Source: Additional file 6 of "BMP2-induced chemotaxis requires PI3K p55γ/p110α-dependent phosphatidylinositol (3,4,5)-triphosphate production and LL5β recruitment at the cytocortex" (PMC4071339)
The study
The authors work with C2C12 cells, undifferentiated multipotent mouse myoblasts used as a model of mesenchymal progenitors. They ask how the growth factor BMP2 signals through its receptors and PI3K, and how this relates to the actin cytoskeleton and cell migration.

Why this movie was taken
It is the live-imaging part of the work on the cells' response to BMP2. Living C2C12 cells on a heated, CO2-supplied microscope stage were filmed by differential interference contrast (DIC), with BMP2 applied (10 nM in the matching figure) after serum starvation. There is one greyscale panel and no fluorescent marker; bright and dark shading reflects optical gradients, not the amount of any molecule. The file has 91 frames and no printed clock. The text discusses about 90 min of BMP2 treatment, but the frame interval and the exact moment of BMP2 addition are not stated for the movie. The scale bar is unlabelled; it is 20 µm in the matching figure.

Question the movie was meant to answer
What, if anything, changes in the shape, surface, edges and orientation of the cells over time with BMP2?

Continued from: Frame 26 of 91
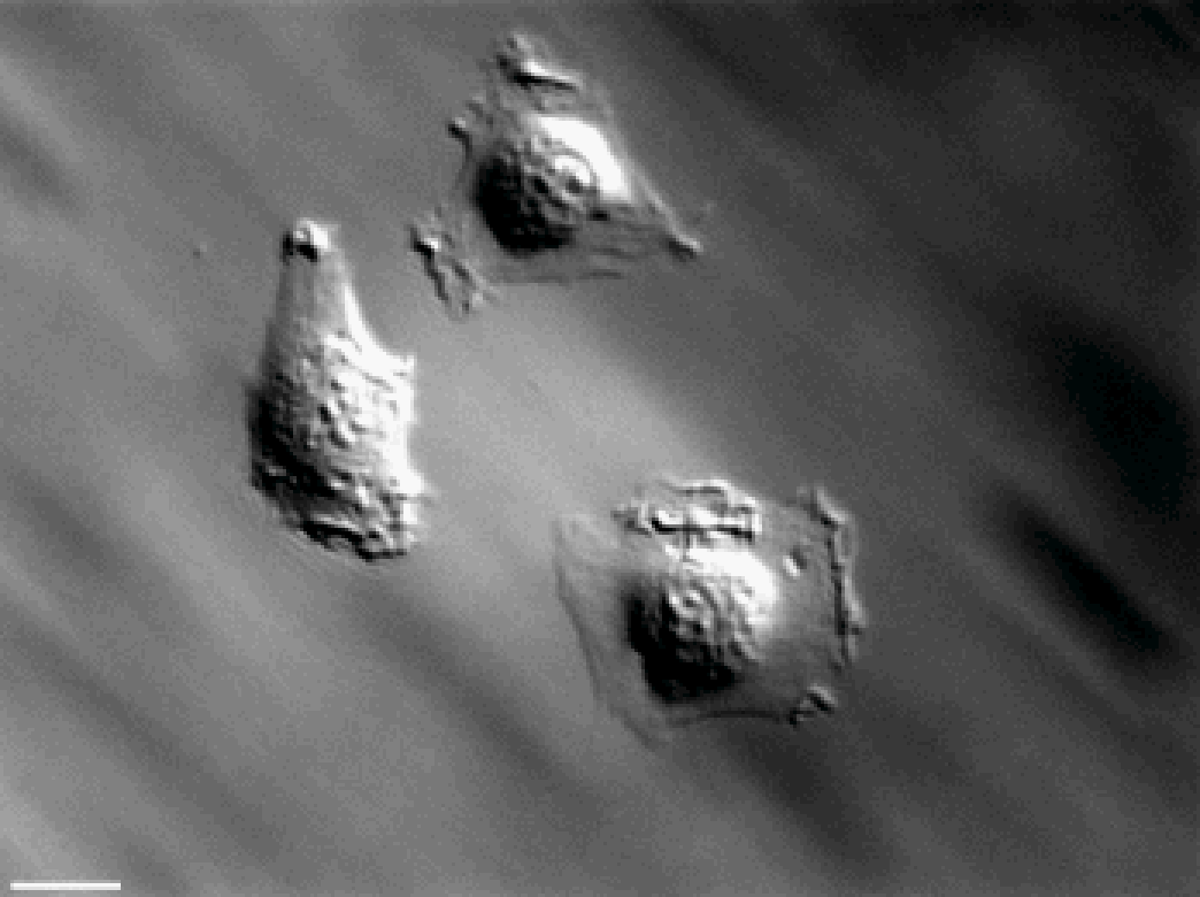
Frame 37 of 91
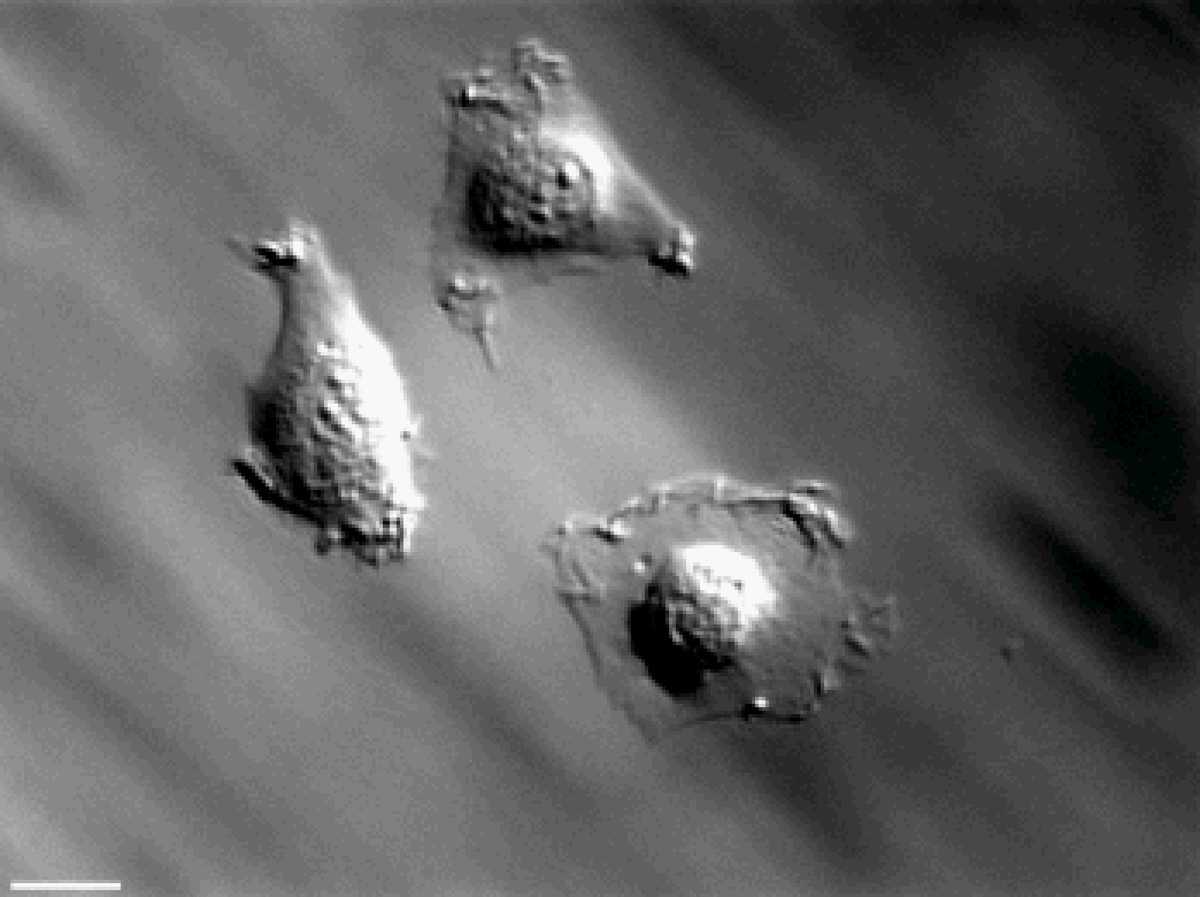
The third cell is becoming less polarised as protrusion spreads around its perimeter. The folds stacked near its body give way to a thin sheet with an arched, ridged margin, and fine projections extend from the adjoining side. The previously quiet lamella also starts ruffling at its upper corner, so it is no longer simply withdrawing. Its body looks more compact amid this flatter skirt, probably because branched actin is assembling along much of the edge.

The tailed cell streamlines as its flank smooths, consistent with cortical tension. Its former tail narrows while still ruffling, and nearby spikes give way to a thick flap. The opposite knob sprouts small protrusions again, so that end has kept its capacity to protrude.

The compact cell spreads a veil between two corners, then folds it back, leaving a straighter margin. Its fan folds and re-extends a spike away from the tailed cell, while its far point thickens into a ruffled knob. Edges turn over quickly, but bodies barely move and no orientation is shared.

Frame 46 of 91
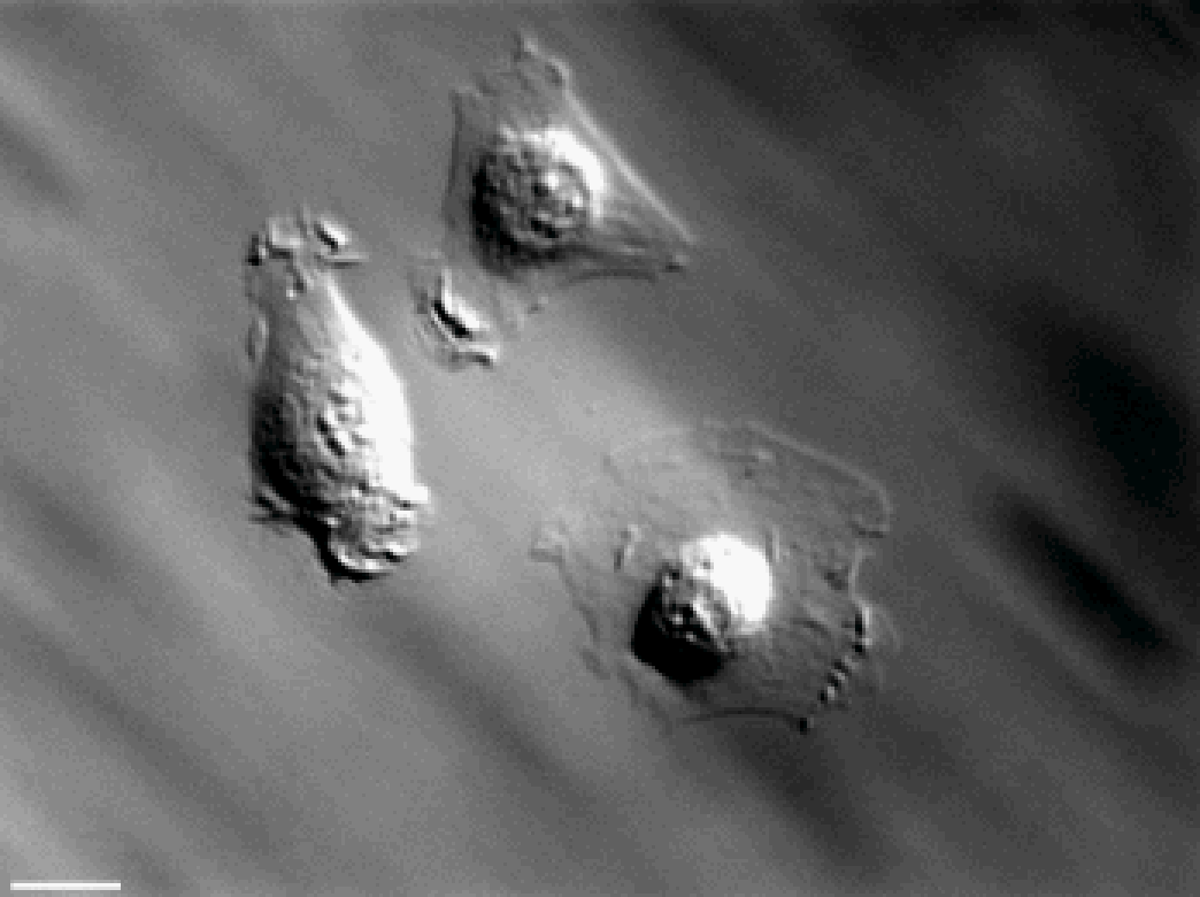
The third cell turns its repeated ruffling into net spreading, extending its upper lamella well beyond the earlier ridged margin. The ridge breaks up, folds appear closer to the body, and a thin sheet with a long, smooth edge replaces it. Probably more of the new branched actin now pushes an adhered edge outward instead of lifting it. The adjoining side still carries a beaded ridge, and the concave lower margin stays pinned between corners.

The compact cell flattens: its ruffled far knob becomes a smooth point, the opposite end thins into a sheet, and a rounded, probably nuclear outline shows more clearly. A fine line along its long flank may be a contractile actin bundle. Its fan spreads, then folds back into a thick ridge, still without touching the tailed cell.

The tailed cell strengthens both ends, widening its small knob into a ruffled head while its former tail forms a rounded, folded lobe. Bodies hardly move, and no common orientation emerges.

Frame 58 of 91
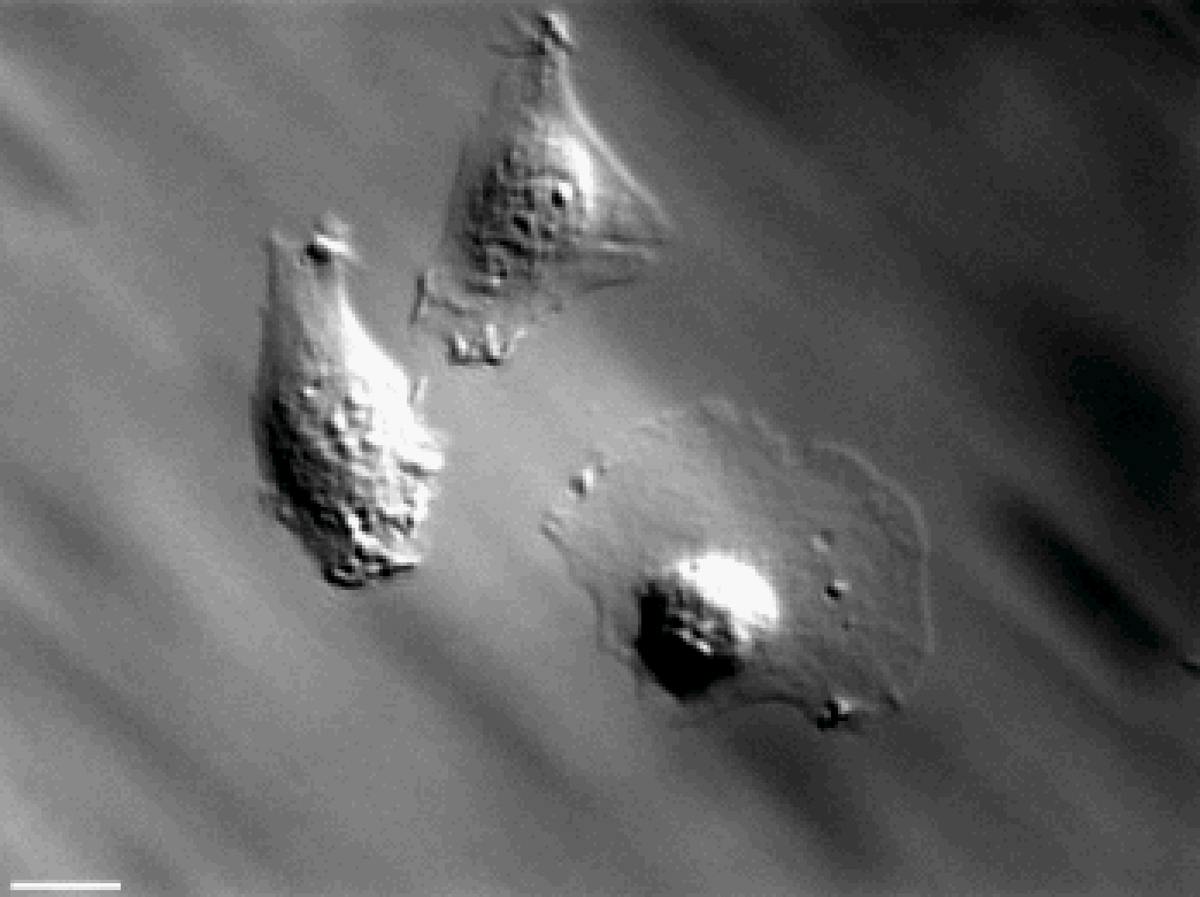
The compact cell is turning its fan from an isolated ruffle into a true extension of the body. The curled fold opens into a folded sheet, then granular cytoplasm fills the thin bridge behind it, so the body lengthens toward the fan while the side corner draws in slightly. Protrusion has probably gained enough adhesion for contents to follow. The opposite corner narrows to a stalk that pushes a few µm outward behind a spiky, ruffled tip, so the cell is lengthening at both ends of a clearer axis.

The third cell keeps converting ruffles into spreading, now mainly along the side that carried the beaded ridge. Long folds rise there three times, each flattening within a frame or two into a broader sheet, and the last leaves a smooth, rounded margin farther out. The area it covers grows by roughly a sixth while its body hardly moves.

The tailed cell shrinks its restarted head to a knob on a smooth neck, while spikes and folds spread along the flank near the opposite end. That again favours the former tail as front, but this contest has reversed before. The cells still share no direction.

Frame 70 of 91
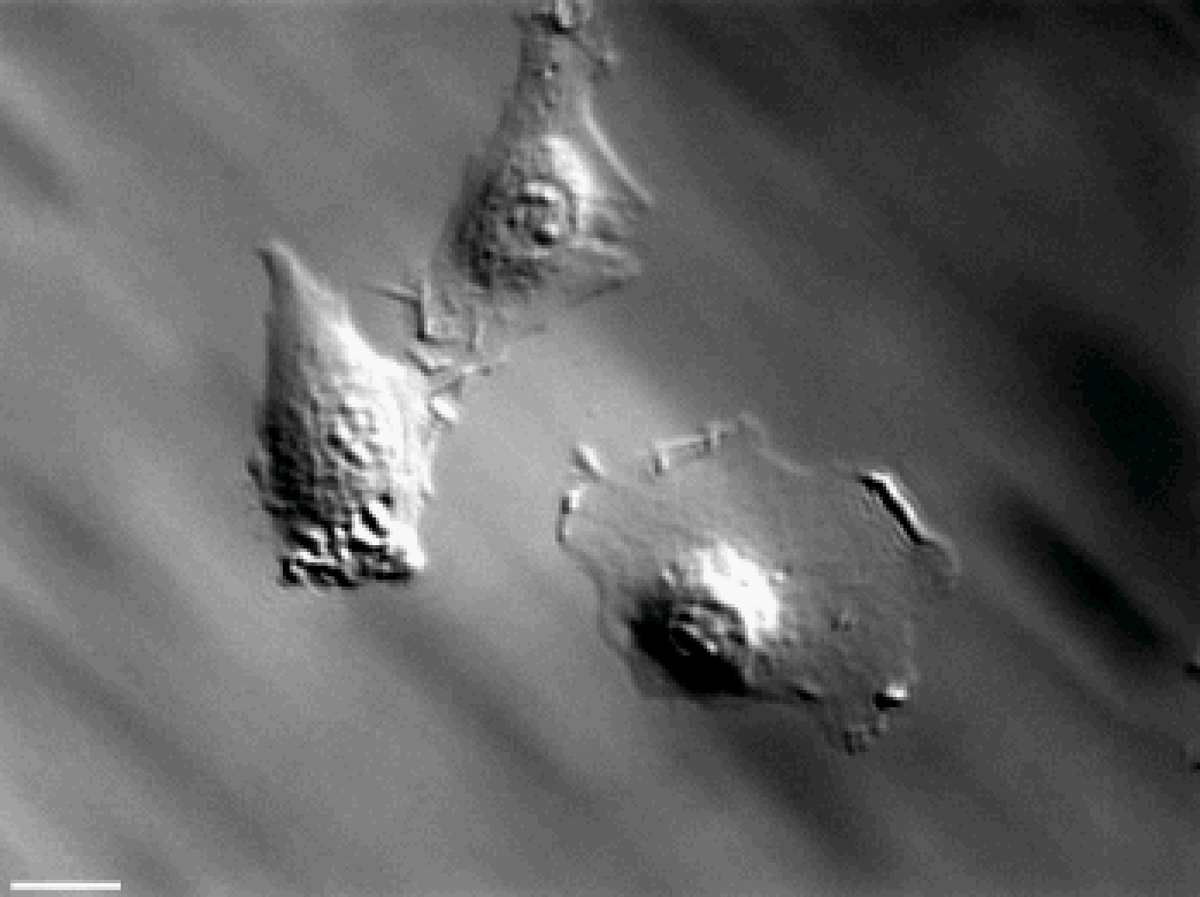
The tailed cell currently favours its former tail as the front. The opposite end loses its ruffled knob, keeps two blunt, quiet corners for about seven frames, then tapers to a single smooth point and draws in by a few µm, consistent with lost adhesion and cortical contraction. The other end meanwhile widens into a squared margin packed with folds that change between frames, so actin protrusion persists there without much advance.

The compact cell keeps refolding its fan and extends it until, over the last few frames, its thin processes meet or overlap spikes from the tailed cell's flank. This is the first apparent contact, but DIC cannot show whether they adhere. Its body flattens, exposing a round, probably nuclear outline.

The third cell turns its smooth margin back into ruffles: a long, thick ridge rises at one corner beside a small advance, and a ruffled lobe grows at another, while the side facing its neighbours withdraws slightly. Spreading is therefore redistributed rather than steadily increasing, and no shared direction emerges.

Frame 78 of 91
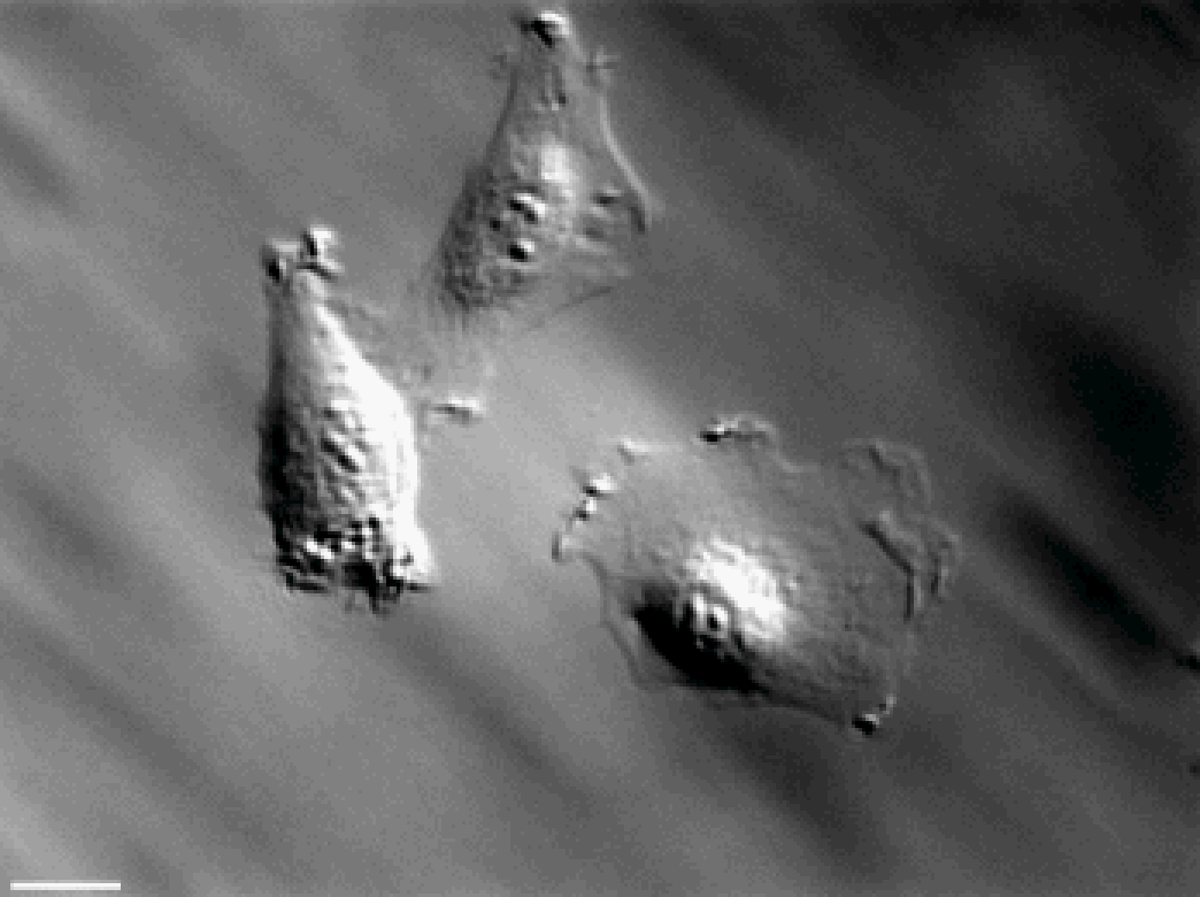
The tailed cell restarts protrusion at the end opposite its former tail, becoming active at both ends again. The smooth point first gains a small knob, then sprouts spikes and finally opens into a two-lobed ruffled head, while the other end keeps folding without much advance.

Between the two neighbours, the tailed cell loses its flank spikes. The flank is briefly drawn straight to a corner beside the compact cell's knobby fan, then becomes smooth and rounded. The fan thins and spreads along this flank, its edges meeting or overlapping it for most of the interval, then refolds into a short bar. Contact may have suppressed local protrusion, as in contact inhibition, but cortical tension alone could also smooth the edge. The compact cell's nucleus, followed by its paired round bodies, probably nucleoli, meanwhile shifts about 4 µm toward the fan, so its body is starting to follow the protrusion.

The third cell repeats its ruffling at the far corner: the ridge flattens into a smooth sheet, re-forms, then gives way within a frame to thin membrane with folds behind it. Its lower ruffled lobe shrinks to a point. Activity persists without a common direction.

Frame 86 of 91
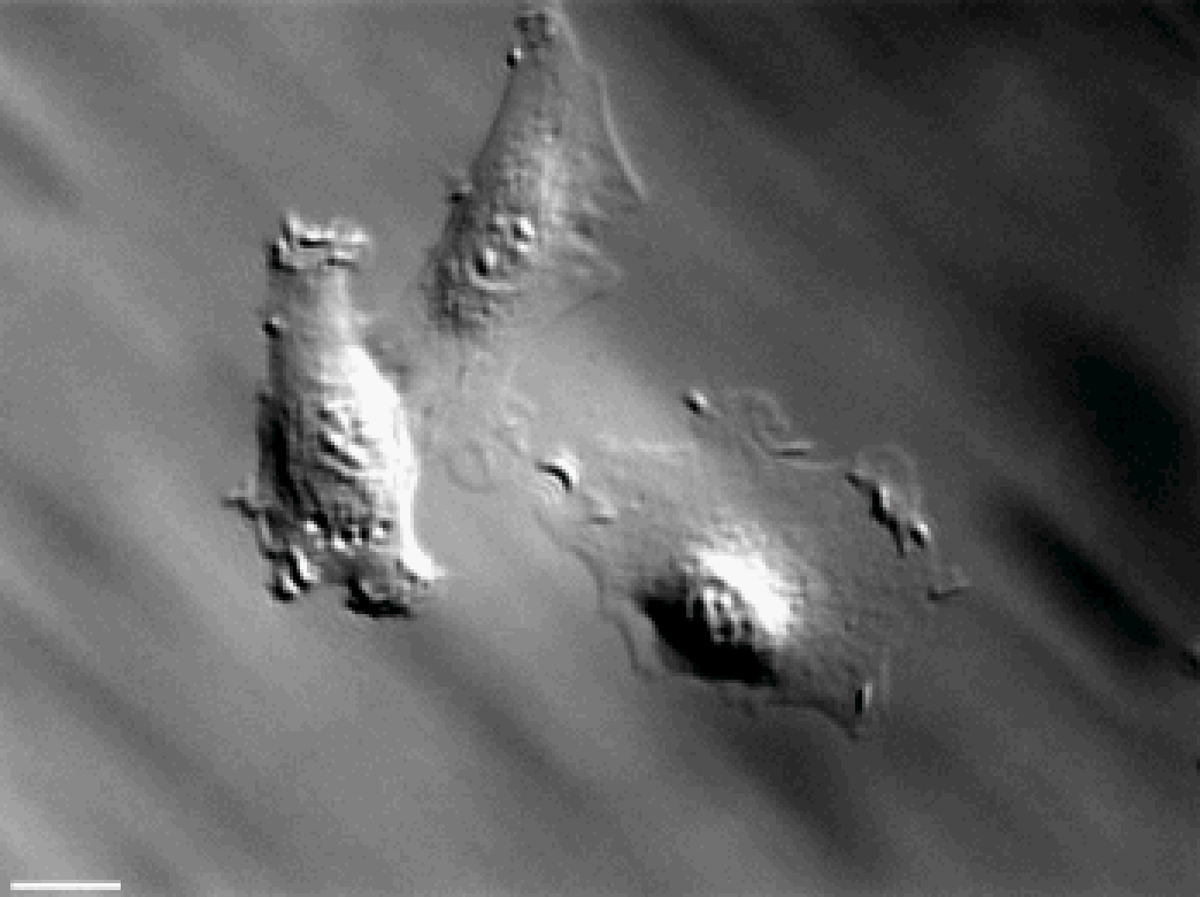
The compact cell now commits its fan to sustained spreading into the gap between its neighbours. The short bar opens into a thin, squared sheet that folds and re-forms but keeps its reach, ending in a curled veil. Its nucleus, marked by the round bodies that are probably nucleoli, travels about 5 µm toward the fan, its fastest run so far, as the opposite end loses its side spikes. Translocation is therefore following protrusion, probably because the fan's adhesions now bear load. The fan keeps spreading beside the tailed cell's smooth flank, which weakens the contact-inhibition idea: any suppression would be one-sided.

The third cell protrudes toward the fan too. Its near corner alternates between flat sheet and upright folds, then lengthens until the two thin margins almost meet, though DIC does not show whether they touch. Its far corner keeps ruffling.

The tailed cell fills its neck and broadens the ruffled head, while its other end splits into two folded lobes with new spikes nearby. It is strongly bipolar again, and the three cells still lack a shared axis.

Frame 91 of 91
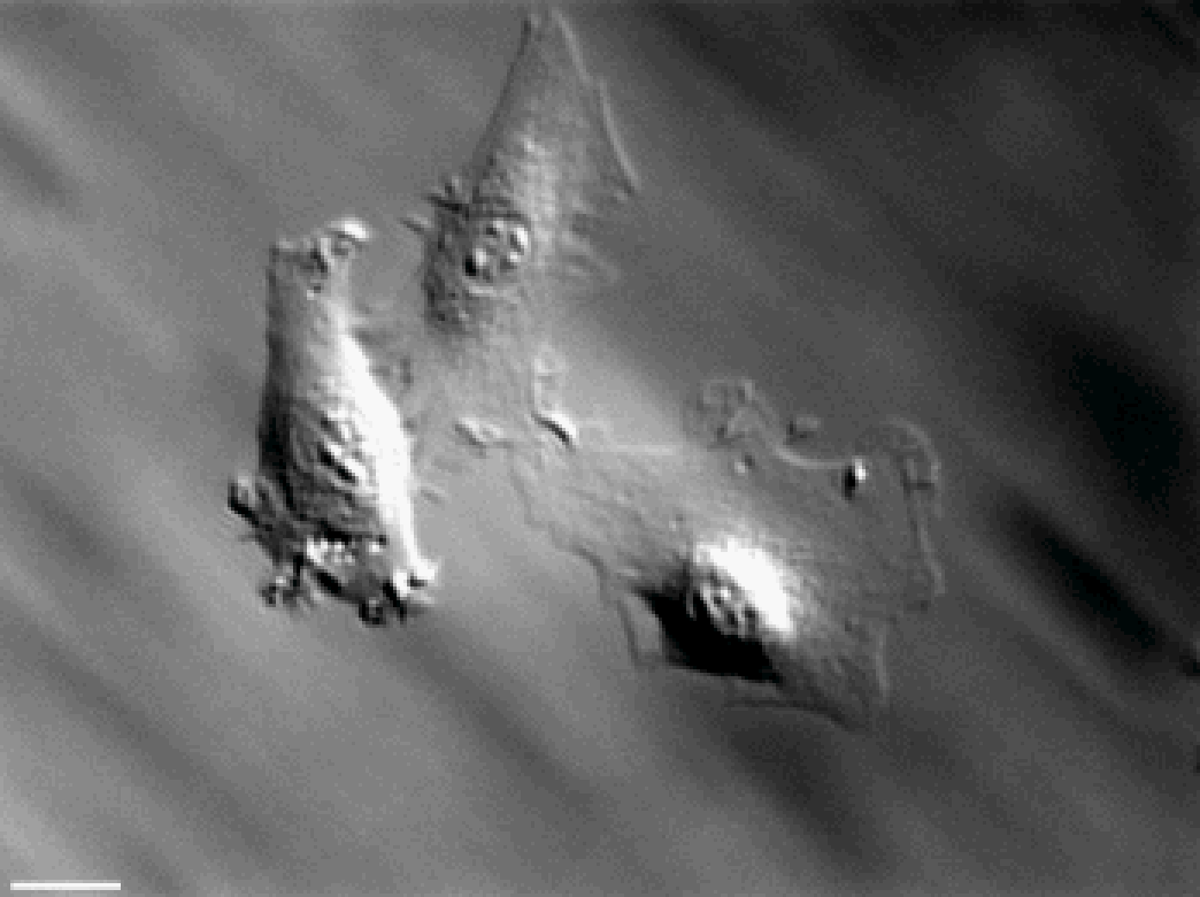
The compact and third cells bring their protrusions together: the compact cell keeps its fan spread while the third cell's near corner lengthens, until their thin margins meet or overlap. Small folds keep forming and flattening there, so contact, if real, has not visibly stopped ruffling, and DIC cannot show whether adhesion has begun. The compact cell's opposite end, which lies at the edge of the field, loses its knobs and tapers smoothly, supporting the fan as its front. A flap on its shoulder folds into short spikes, and its nucleus slows, advancing only 1–2 µm.

The third cell also flattens the thick folds at its far side into a rounded, thin lamella slightly farther out, probably as branched actin pushes a better-adhered edge. The tailed cell narrows its ruffled head, while its other end breaks into spikier folds and a side lobe thickens, leaving it bipolar.

Over the movie, edges remodel continually and spreading shifts locally. Bodies move only modestly: the tailed cell's contents about 14 µm toward its former tail, and the compact cell's nucleus about 10 µm toward its fan after frame 70. No orientation is shared. Without an untreated comparison or a marked addition time, BMP2's contribution remains unresolved.

